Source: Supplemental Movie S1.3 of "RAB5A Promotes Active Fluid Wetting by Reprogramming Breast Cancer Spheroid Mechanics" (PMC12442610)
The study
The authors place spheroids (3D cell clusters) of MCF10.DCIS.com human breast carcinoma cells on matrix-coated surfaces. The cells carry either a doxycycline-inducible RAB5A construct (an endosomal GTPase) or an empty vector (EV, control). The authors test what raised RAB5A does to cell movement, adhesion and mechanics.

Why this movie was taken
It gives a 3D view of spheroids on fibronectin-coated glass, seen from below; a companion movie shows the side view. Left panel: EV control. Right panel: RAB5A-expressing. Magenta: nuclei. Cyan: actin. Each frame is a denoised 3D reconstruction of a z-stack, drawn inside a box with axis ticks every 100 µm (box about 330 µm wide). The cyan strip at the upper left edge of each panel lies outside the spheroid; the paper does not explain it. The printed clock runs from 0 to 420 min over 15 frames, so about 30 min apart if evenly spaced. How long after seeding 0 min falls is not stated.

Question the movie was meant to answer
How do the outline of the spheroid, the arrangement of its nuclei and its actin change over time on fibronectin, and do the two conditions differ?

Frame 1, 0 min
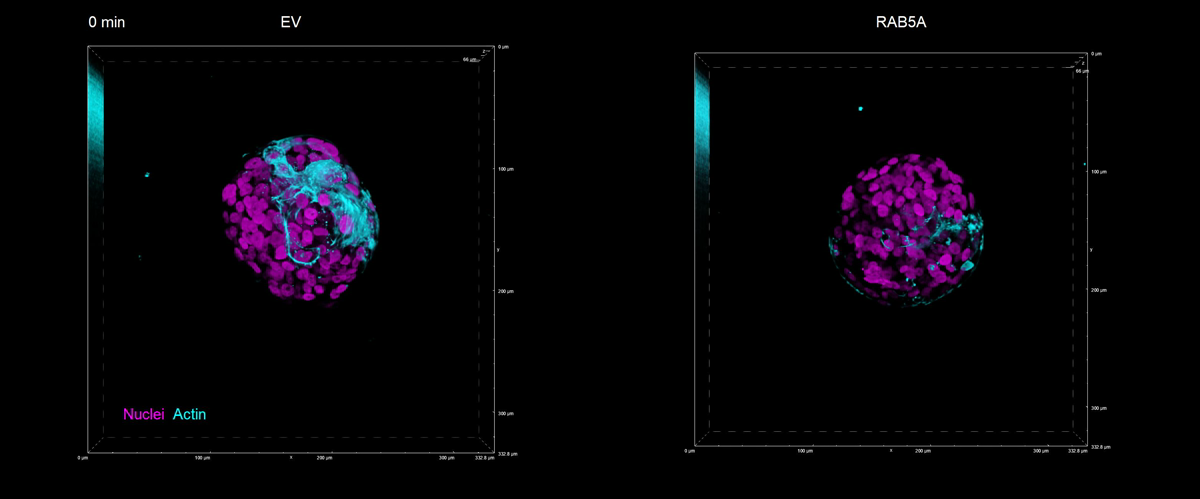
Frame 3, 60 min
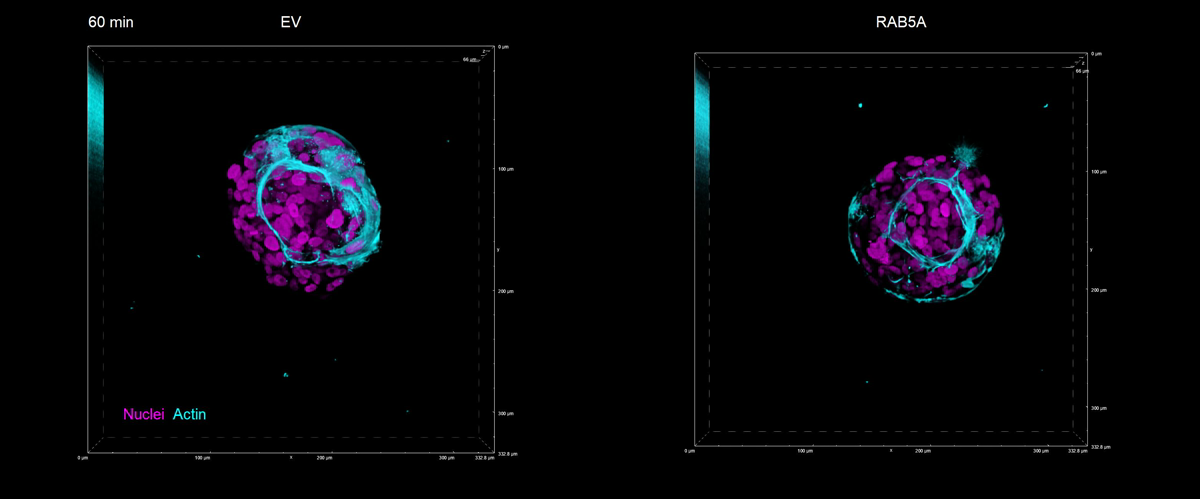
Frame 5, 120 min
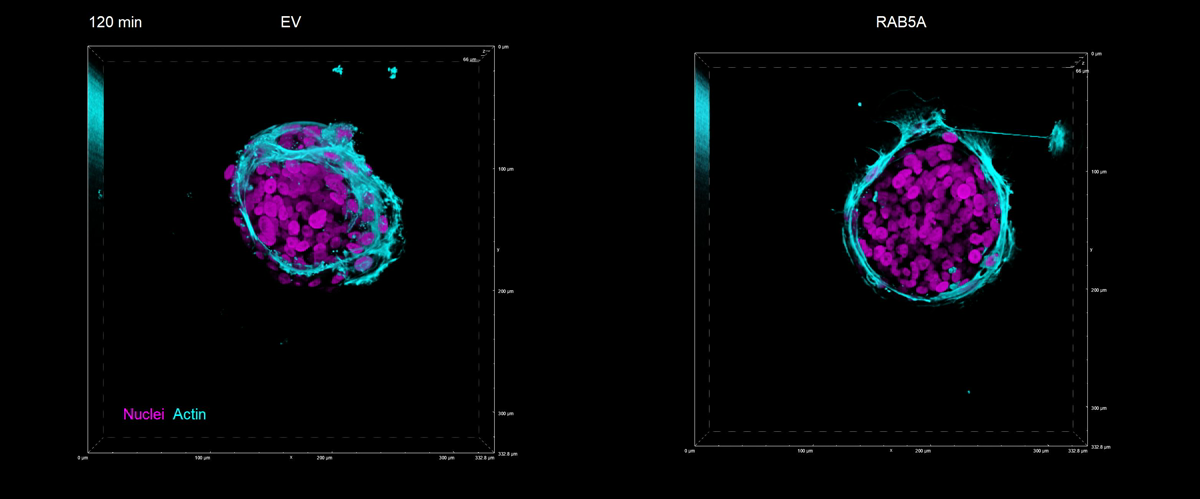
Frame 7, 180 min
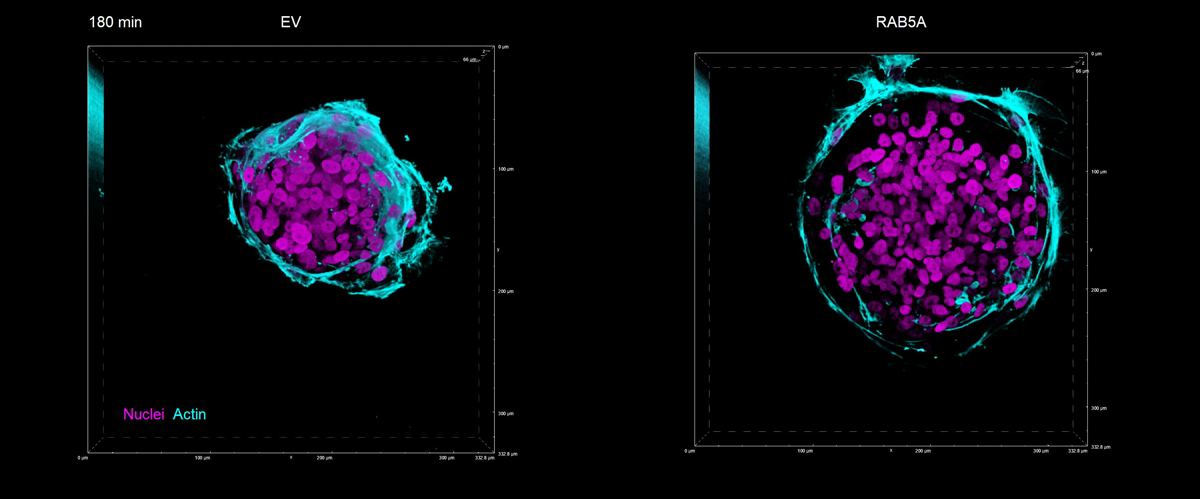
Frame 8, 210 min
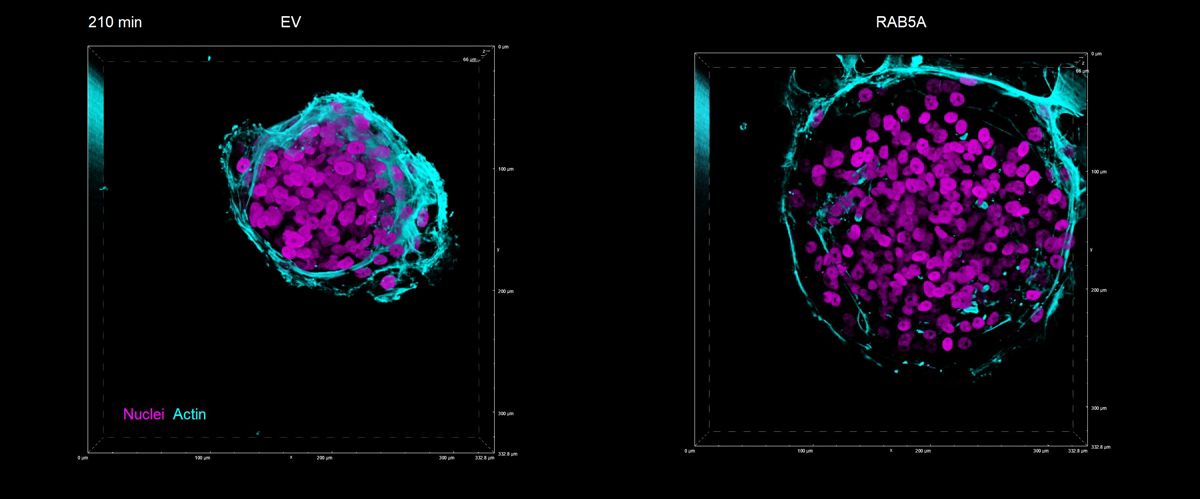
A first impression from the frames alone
A fan-shaped actin body with no visible nucleus leaves the RAB5A spheroid on a long tether, faster than any tissue edge. Seen: an actin fan beyond the upper nuclei at 60 min is separated from the rim and joined to it by a thin thread at 90 min, lies about 90 µm away at 120 min, and at 150 min only the thread is seen running out of the field. If it is one object, it moves roughly 1.2-1.5 µm/min, two to three times the tissue edge. No nuclear signal is seen in it, although nuclei elsewhere are widely labelled. Established: motile anucleate fragments can crawl with a lamellipodium, and escaping cells leave retraction fibres. Inference: it could be a shed cytoplast, an extremely extended protrusion, or a whole cell lacking the nuclear marker. Each would be a distinct mode of escape from a spheroid that otherwise stays cohesive.

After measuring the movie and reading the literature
Cell fronts pull out on threads, sometimes snapping
Edge cells of two of four RAB5A-expressing tumour spheroids sent out thin crawling fans with no visible nucleus on threads tens of micrometres to over 100 µm long; in the spheroid filmed every 10 minutes, 2 of 8 fans visibly broke off and 3 of 8 shrank back into the sheet.

What is missing comes first: no movie combines a DNA label with 10 min sampling of these fans, there is no membrane label, and nothing here tests cause.

A spreading RAB5A spheroid pulls its edge forward behind a ring of actin. In the main movie one front breaks ranks. By 90 min a fan of actin is joined to the rim only by a thread, and by 120 min it sits at the end of a straight 74 µm thread. It moves 1.23 and then 1.48 µm/min, about twice the nearby rim, which I read by eye. Its magenta signal at 90 and 120 min is zero by a measure that finds pale nuclei under rim actin, though not the very faintest. So the observation stands for 1 fan. It leaves the field still tethered.

Movie S2.1, phase contrast every 10 min, shows how such fans arise and end. I counted 8 by eye in its RAB5A spheroid. They grow from ordinary edge lamellae through a narrowing neck. Three measured fronts advance at 1.2-1.65 µm/min while the spheroid radius grows at about 0.6. Three of 8 collapse and rejoin the sheet. Two of 8 lose their thread in view: one fragment keeps changing shape and itself divides in two, the other rounds up and is later taken into the sheet. Three of 8 left the field or were faintly tethered when last inspected. The first reader's shed fragment and extreme protrusion are therefore two endings of one process.

Several results cut the other way. One of the 8 has a phase-bright body on its thread, so a cell body may partly follow. Collapsed fans could hide a small nucleus. A thread-contrast measure failed, so breakage rests on eye. S1.1 and S4.1 showed no such fan in sampled frames, and S4.1 fans have nuclei. That makes 2 of 4 RAB5A spheroids and 0 of 4 EV spheroids, too few to credit RAB5A; the only automatic EV hit in S2.1 was debris.

I conclude that these are over-extended fronts of anchored edge cells (80%), some of which break. A weakly labelled whole cell remains possible (13%). The paper describes lamellipodia and a cohesive front; I found no mention of tethered fans in the text searched or in Figures 1-4, S2 and S3, but Fig. S1e could not be opened. Cells torn into fragments by their own fronts are known (PMC2645504). What is left is the repeated case at a carcinoma spheroid edge.

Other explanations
1) Whole cell with weak or no H2B marker, trailing a retraction fibre: 0.13. FOR: virally introduced marker, widely varying nuclear brightness, faint spots near the limit; the bright body on one S2.1 thread. AGAINST: no nucleus resolved by phase contrast in thin fans; fans emerge from rim lamellae.
2) Fully shed cytoplast: for the main fan while in view, 0.02, since it is tethered whenever seen; later, unknown. In S2.1 it fits 2 of 8 fans, if they lack a nucleus.
3) Simple long protrusion that always returns: fits 3 of 8 in S2.1; excluded as a full account by the 2 of 8 that broke.
4) Separate objects, debris or reconstruction artefact: 0.02. AGAINST: attached thread, constant architecture, repeat in a movie that is not a reconstruction. Debris was the answer for the single EV hit.

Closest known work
OPENED (passages): PMC2645504, a model of cell locomotion and cytofission; it cites large multinucleate cells torn into fragments by several leading edges, and moving fragments of fish keratocytes. Same: crawling fronts can tear a cell apart, and fragments move. Differs: a model and single cells, Dictyostelium and keratocytes. What is left as new: the same kind of event repeatedly at the edge of a spreading carcinoma spheroid, with counted fates.
NOT OPENED (search openings only): PMC12341899, experimentally enucleated cells still migrate, no tether or tissue; PMC8918985, bridges between leader and far-away follower cells in keratocyte sheets, whole cells; PMC7477119, breast cancer cells tethering to osteogenic cells, a different partner; PMC11473597, migrasomes on retraction fibres, much smaller vesicles.
Recalled only, untested: long-tail phenotypes when rear retraction fails; tumour cytoplasts in vivo.

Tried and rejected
Residual red in the fan is striped compression noise also seen on the thread; B-G removes it. The 60 min frame was dropped for the nucleus question. The automatic count of isolated nuclei missed the packed core, so no marker-negative fraction is given. The upward rim-speed line in S2.1 is uneven, so core radius was used. The automatic extension count can include debris; the EV hit was debris, and fans were counted by eye. Thread contrast in S2.1 failed its own positive control and rose again when the sheet arrived, so breakage times are by eye. My earlier reading that severing was not seen was wrong and is withdrawn: later frames show it in 2 of 8.

